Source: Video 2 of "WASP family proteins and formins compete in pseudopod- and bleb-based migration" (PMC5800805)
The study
The authors make Dictyostelium discoideum (Ax3) mutants lacking actin regulators, including WASP (gene wasA), alone or in combination, and test growth, endocytosis, protrusions and chemotaxis.

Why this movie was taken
It is part of the description of the single WASP knockout, comparing actomyosin in live cells moving in a folate gradient (the paper's assay is under agarose). Top row: wild-type cell; bottom row: wasA− cell (labelled). Columns: red channel, green channel, merge. The supplement list says only "actomyosin dynamics"; from similar experiments in the paper, red is probably LifeAct-mRFP (F-actin) and green GFP-myosin II heavy chain, but this is not stated for this file. Probably spinning disc confocal, which the methods say was acquired every 2 s; the interval for this movie is not confirmed. 49 frames. No clock, scale bar or gradient direction is shown in the frames supplied.

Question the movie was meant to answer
How are F-actin and myosin II distributed over time in migrating cells with and without WASP, and how do the cells change shape as they move?

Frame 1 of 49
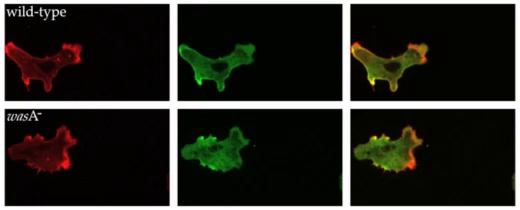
Dictyostelium cells crawl by dividing labour within one cortex: Arp2/3-driven actin assembly, activated mainly by SCAR/WAVE, pushes out pseudopods, while myosin II contracts the flanks and rear. In other work, WASP also activates Arp2/3 and is linked to clathrin-coated pits; how far it supports pseudopods or the rear is debated. Removing wasA tests whether a cell without it can still keep protrusion and contraction apart. I take the two markers to be LifeAct (F-actin) and GFP-myosin II, which is probable but not stated for this file.

Both cells are already polarized. The wild-type cell is branched, with F-actin concentrated in a ruffled lobe that carries little cortical myosin, probably its leading pseudopod. Both markers overlap at the opposite end and in a pointed corner trailing a thin, F-actin-marked strand, probably a retracting site still stuck to the substrate. The dark oval that excludes both markers could be the nucleus or a large vacuole.

The wasA− cell also builds F-actin-rich, myosin-poor protrusions on one side, so WASP is not essential for making them. Its body is broader, and its flanks bristle with short projections, some rich in myosin. These could be poorly retracted membrane or small protrusions; one frame cannot tell, nor show whether they are typical of the mutant.

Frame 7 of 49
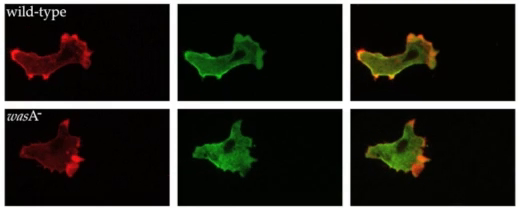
Both cells advance by pairing actin-driven protrusion at the front with myosin-associated retraction behind it. In the wild-type cell, the leading lobe fans out into a broad ruffled front, rich in F-actin and poor in cortical myosin, and the dark oval travels forward into its neck. A rounded flank projection shortens to a corner: myosin concentrates at its tip by frame 3, where a thin F-actin strand appears, then fades relative to F-actin. This fits contraction of an old protrusion that remains partly attached.

On its other flank, near the rear, the wild-type cell throws out a smooth rounded bump within about one frame (2 to 3). The old cortex stays behind as an F-actin line across the base, F-actin reappears at the new margin, and myosin gathers as the bump is drawn back by frame 7. This is how a bleb behaves: pressure lifts membrane off the cortex, which is then rebuilt (PMC7007555).

The wasA− cell clears its myosin-rich upper-flank projections within about four frames, which favours retracting membrane; the lower-flank spikes persist. Its rear, with little F-actin or myosin cap, tapers and advances more than twice as far as the wild-type rear, so retraction works without WASP. Its front is split among several F-actin-rich lobes and a narrowing side arm, probably competing pseudopods.

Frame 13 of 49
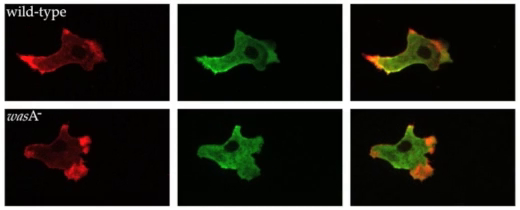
The cells' rears now part ways: the wild-type rear gives way while the wasA− rear stops. Between frames 10 and 11 the wild-type myosin-rich body edge pulls forward while the tip holds roughly in place, drawing out an F-actin-rich, myosin-poor tail. I read this as contraction against a remaining adhesion, though a small rearward protrusion could contribute. Of its two flank spikes, the front one flattens.

At the wild-type front, cytoplasm bulges past the F-actin arc by frames 11–13. The bulge could be a bleb, as on the flank earlier, but the front advances steadily instead of jumping, so a thin pseudopod with weaker F-actin fits too.

The wasA− rear creeps forward until about frame 10 and then halts. From about frame 12 an F-actin patch grows inside its end without any gain in myosin; because it brightens after the halt, it cannot simply have caused it. At the front, F-actin concentrates in two expanding lobes separated by a cleft, the upper growing from about frame 8. The side arm shortens, and the F-actin cap at its tip gives way to myosin, as expected of a losing pseudopod. The lower-flank spikes largely smooth out, so they too were transient.

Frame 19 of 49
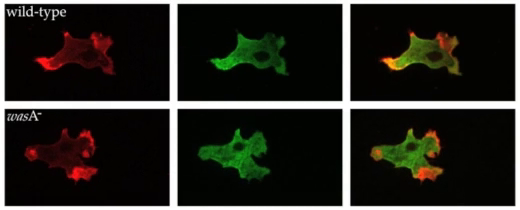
The clearest difference between the cells is now at the rear. The wild-type cell pulls its back in steadily, bringing the whole tail forward. Myosin reaches closer to the F-actin-rich tip, so the two markers overlap more, as expected if contraction is clearing the last attachment. Its flank corner stays nearly fixed while the body passes, with a strand at its tip, probably still stuck to the substrate.

The wild-type front splits: an F-actin-rich lobe persists, while the earlier bulge extends from about frame 14 into a second lobe with less F-actin. An F-actin line remains behind this lobe, as after a bleb, but it lengthens step by step over several frames and its margin carries some F-actin. A weak pseudopod is therefore at least as likely, and the two modes may be mixed.

The wasA− cell keeps extending both lobes, but its rear hardly moves, so the body stretches. The F-actin patch inside the rear end sharpens while myosin there stays no higher than in the rest of the cell, so this rear lacks the contractile zone of the wild-type one. The patch could be an endocytic cup, an adhesion or misplaced Arp2/3 activity; in other work wasA− cells hold active Rac and persistent F-actin in an enlarged rear (PMC6926487).

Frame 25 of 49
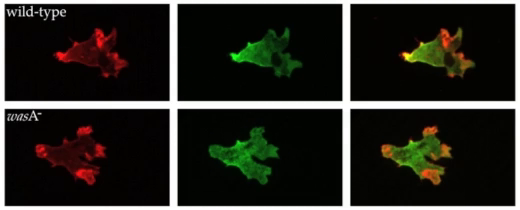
The wild-type cell completes most of its tail retraction, while the wasA− rear starts to follow late. The wild-type tail advances steadily and shrinks to a small knob, with myosin and F-actin overlapping just ahead of an F-actin-rich tip. Its flank corner finally collapses to a stub with a thin strand.

At its front, the lobe with less F-actin broadens and gains F-actin-rich edges, consistent with a pseudopod building there. The other lobe curls its F-actin into a small ring around a dim centre for several frames before splitting into two horns. In other work such rings outline macropinocytic cups (PMC5154761), but a ruffle seen end-on would look similar and no uptake is visible. The dark oval narrows as it enters the neck between the lobes.

The wasA− rear holds until about frame 22, then moves forward, so the rear difference was partly one of timing. Its F-actin patch travels with it, arguing against a fixed adhesion, and shows little matching myosin enrichment. At the upper front, the continuous F-actin arc breaks into two caps, probably one pseudopod splitting. The side arm retracts, and the mutant's dark oval fades: an emptying contractile vacuole, or a body leaving the focal plane.

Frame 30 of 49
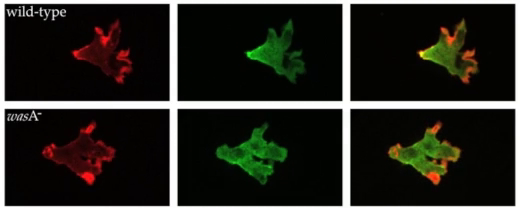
The wild-type cell finishes drawing in its rear, which advances faster than its front, so the body shortens into a compact wedge. Myosin now reaches nearly to the tail tip, overlapping the F-actin there as the F-actin-only knob shrinks. This fits contraction clearing the last attachment. The flank stub is absorbed, while the front remains split: the upper lobe narrows into long prongs, and F-actin-rich fingers sharpen around the lower lobe.

The wasA− rear also advances, but less than half as far, and stays blunt. Its F-actin patch breaks into spots and short arcs, again without a matching myosin cap. This looks more like persistent actin assembly, perhaps cups or small protrusions, than a contractile rear. Yet a myosin-rich flank spike is absorbed by about frame 28, so local retraction still works.

The mutant's middle lobe first extends two F-actin spikes; by frames 29–30 cytoplasm has filled between them into a rounded, less F-actin-rich front, possibly by blebbing. The upper pseudopod narrows to a finger.

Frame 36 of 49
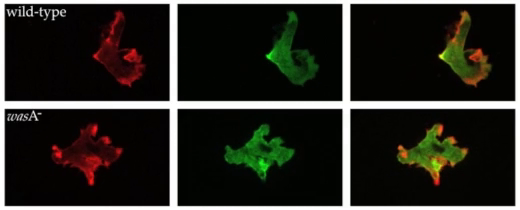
The wild-type cell keeps its myosin focused at one rear point, while the wasA− cell gathers myosin in a side lobe and leaves its rear without a myosin cap. The wild-type rear moves forward steadily, more than twice as far as the mutant's, and ends in a small point where myosin and F-actin overlap. At its front, the lower lobe's fingers fill into an F-actin-rich fan by about frame 33, while the shorter upper prong is lost, leaving two arms that both still extend. An F-actin-rich flap from the lower lobe comes to lie against the dark oval, either a ruffle folded back over it or a prong enclosed as the lobe spreads.

In the wasA− cell, F-actin assembles in the cleft between the middle and lower lobes from about frame 30 and bridges it. The lower lobe beyond it tapers to a spike, and myosin builds up at its base from about frame 34 as the gaps close. This is consistent with a losing pseudopod being contracted, so this cell makes the local switch without WASP. The rear keeps F-actin spots with little myosin and pushes a small F-actin-rich bud out sideways, which suggests protrusive rather than contractile activity there. The upper finger hooks over and a new bud grows beside it, so protrusion stays dispersed. The mutant's dark oval is distinct again, which fits a refilling vacuole or a body returning to focus.

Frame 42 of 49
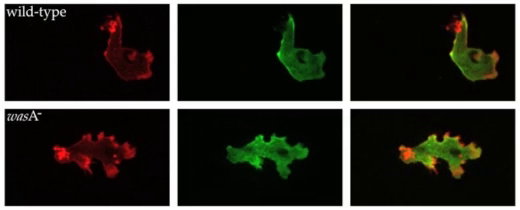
The wild-type cell commits to its lower arm. The upper arm stops extending and narrows, F-actin fades from its tip and myosin lines its edges, as in a losing pseudopod, so contraction probably spreads beyond the rear corner. That corner keeps its myosin but advances only about half as fast as before. On the arm's rear-facing side, the remains of an old projection condense into bright, myosin-poor F-actin clumps, probably collapsing membrane, so such clumps are not unique to the mutant. The lower lobe restricts F-actin to its advancing margin, its underside smooths, and the F-actin flap lying against the dark oval shrinks and dims.

The wasA− cell repeats the local switch twice. Its lower lobe shortens as the basal myosin patch peaks near frame 38, then dims by frames 41–42; its upper finger loses its F-actin cap around frames 38–39, leaving a myosin-rich stub. Yet the front advances while new F-actin-rich lobes grow on both sides, so protrusion is still divided. The rear almost stops and gathers brighter F-actin clusters while its myosin falls, so the body stretches. Persistent, myosin-poor F-actin at the back is consistent with misplaced actin assembly.

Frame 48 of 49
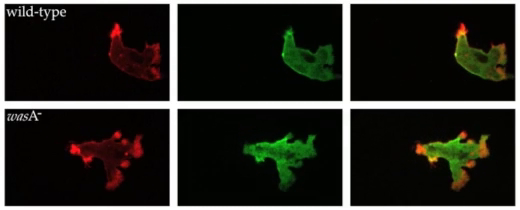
The wasA− cell now pulls in the rear that had stalled. The rear advances farther than the front, mostly after about frame 44, so the body shortens and its F-actin clusters condense into a knob on a narrowing neck. The knob stays myosin-poor while myosin lines the flanks ahead of it. Contraction may therefore draw the rear in from the sides, so without WASP retraction appears delayed and episodic rather than lost. The lower-flank stub shrinks with both markers overlapping. Protrusion stays dispersed: the lower front lobe lengthens, F-actin-capped buds grow on both sides, and the front flattens.

In the wild-type cell, the losing arm shortens and its F-actin clumps gather into a cap with myosin just behind it, while the old rear corner dims and slows, as if retraction were shifting to the arm. The cap resembles the mutant's rear knob but has a different history: it forms on a former front lobe, whereas the mutant's F-actin arose inside its rear. In other work, wild-type rears show active Rac mostly when old pseudopods are swept back, while wasA− rears hold it persistently (PMC6926487), so misplaced assembly remains a good candidate for the mutant, though no Rac marker is present here. The winning lobe itself splits from about frame 44, so dividing the front is not specific to the mutant.

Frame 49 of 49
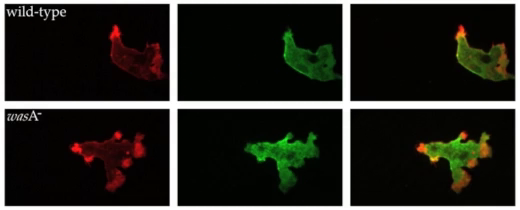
The wild-type cell starts to reunite its divided front. The F-actin-rich, myosin-poor margins of its two front lobes meet across the cleft, leaving only a small gap between them, so the split noted from frame 44 was brief. New actin assembly probably filled the cleft, though one lobe spreading over the other, or a pocket of medium being enclosed, would look similar. The weakened myosin spot at its old rear corner stays about the same, while F-actin still caps the losing arm.

The wasA− cell changes little in this single step. Its rear knob edges forward, still myosin-poor, a small bud near the front flattens, and the F-actin-rich lower bud broadens. Its protrusions remain separate.

Over the movie, the wasA− cell keeps F-actin-rich protrusions and myosin-associated retraction, but its rear moves in bouts and never gains the myosin-rich tip that the wild-type tail acquires. It also spreads protrusion over more F-actin-rich sites, though only in the second half; at first the two cells have similar numbers. With one cell per genotype, these differences could be individual variation.

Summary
A crawling Dictyostelium cell moves by assembling F-actin at its front while myosin II contracts flanks, rear and failed protrusions. I take the markers as LifeAct and GFP-myosin II, which is unconfirmed. The 49 frames would span about 96 s if taken every 2 s; the wild-type cell travels about 1.2 times its starting length, which would be fast for this assay, so the interval may be longer (a guess).

The wild-type cell began branched, with an F-actin-rich, myosin-poor front, and blebbed once on its flank (frame 3). Its rear gave way at frames 10–11, leaving an F-actin-rich, myosin-poor tail, which shortened to a myosin-overlapping point by frame 30. Its front split, and from about frame 36 to 42 it committed to the lower arm while the upper arm began to retract.

The wasA− cell lost some F-actin-rich protrusions with local myosin accumulation (frames 34–42) but grew others. Its rear advanced readily at first, stalled around frames 10–22 and 36–43, and caught up in between and afterwards. Myosin-poor F-actin appeared inside the rear from about frame 12, just after the first stall began, and stayed. Overall the wild-type trailing end travelled about 1.6 times as far on screen.

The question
Partly answered. Both cells put F-actin in protrusions with little cortical myosin (frames 1, 13, 30), so WASP is not required for that arrangement. The rears differ most. A myosin-poor F-actin tip alone does not distinguish them, since the wild-type tail has one at frames 11–22; but strong myosin sits just ahead of it and takes over the tip by about frame 30. The mutant's rear tip never becomes myosin-rich. This matches other work in which wasA− cells keep active Rac, SCAR/WAVE and F-actin in an enlarged rear and retract it poorly (PMC6926487). Wild-type shape passes from branched to wedge to two-armed; the mutant stretches and shortens episodically, with more F-actin-rich lobes than wild type only in the second half. However, the wild-type front also splits, and its losing arm carries similar F-actin clumps. One cell per genotype, and no confirmed interval or gradient direction, prevent conclusions about WASP's general role or chemotaxis.

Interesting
1. F-actin persists at the wasA− rear (frames 12–49) with little myosin. It arose inside the rear, unlike the wild-type clumps on a swept-back arm, which favours misplaced Arp2/3 activity over collapsing membrane; stalled endocytic sites remain possible. I am confident of the pattern, less of its cause. The rear can advance while carrying it, so it does not by itself block retraction. Test: image active-Rac, SCAR, Arp2/3 and clathrin reporters in many mutant and WASP-rescued cells.

2. The wild-type cell seems to move its rear: as the old corner slows and its myosin dims, the losing arm becomes an F-actin-capped retracting end (frames 42–49). Moderately sure; the movie stops before retraction finishes. Test: longer recordings, with local inhibition of myosin in the arm.

3. Blebs accompany pseudopods. The wild-type flank bump at frame 3 is a convincing bleb: it appears in about one frame, leaves an F-actin line behind, then gathers myosin and is drawn in. The bulges at the wild-type front (frames 11–17) and mutant front (29–30) are only possible blebs; the wild-type one grows gradually. Test: fast simultaneous membrane and F-actin imaging, with and without blebbistatin.

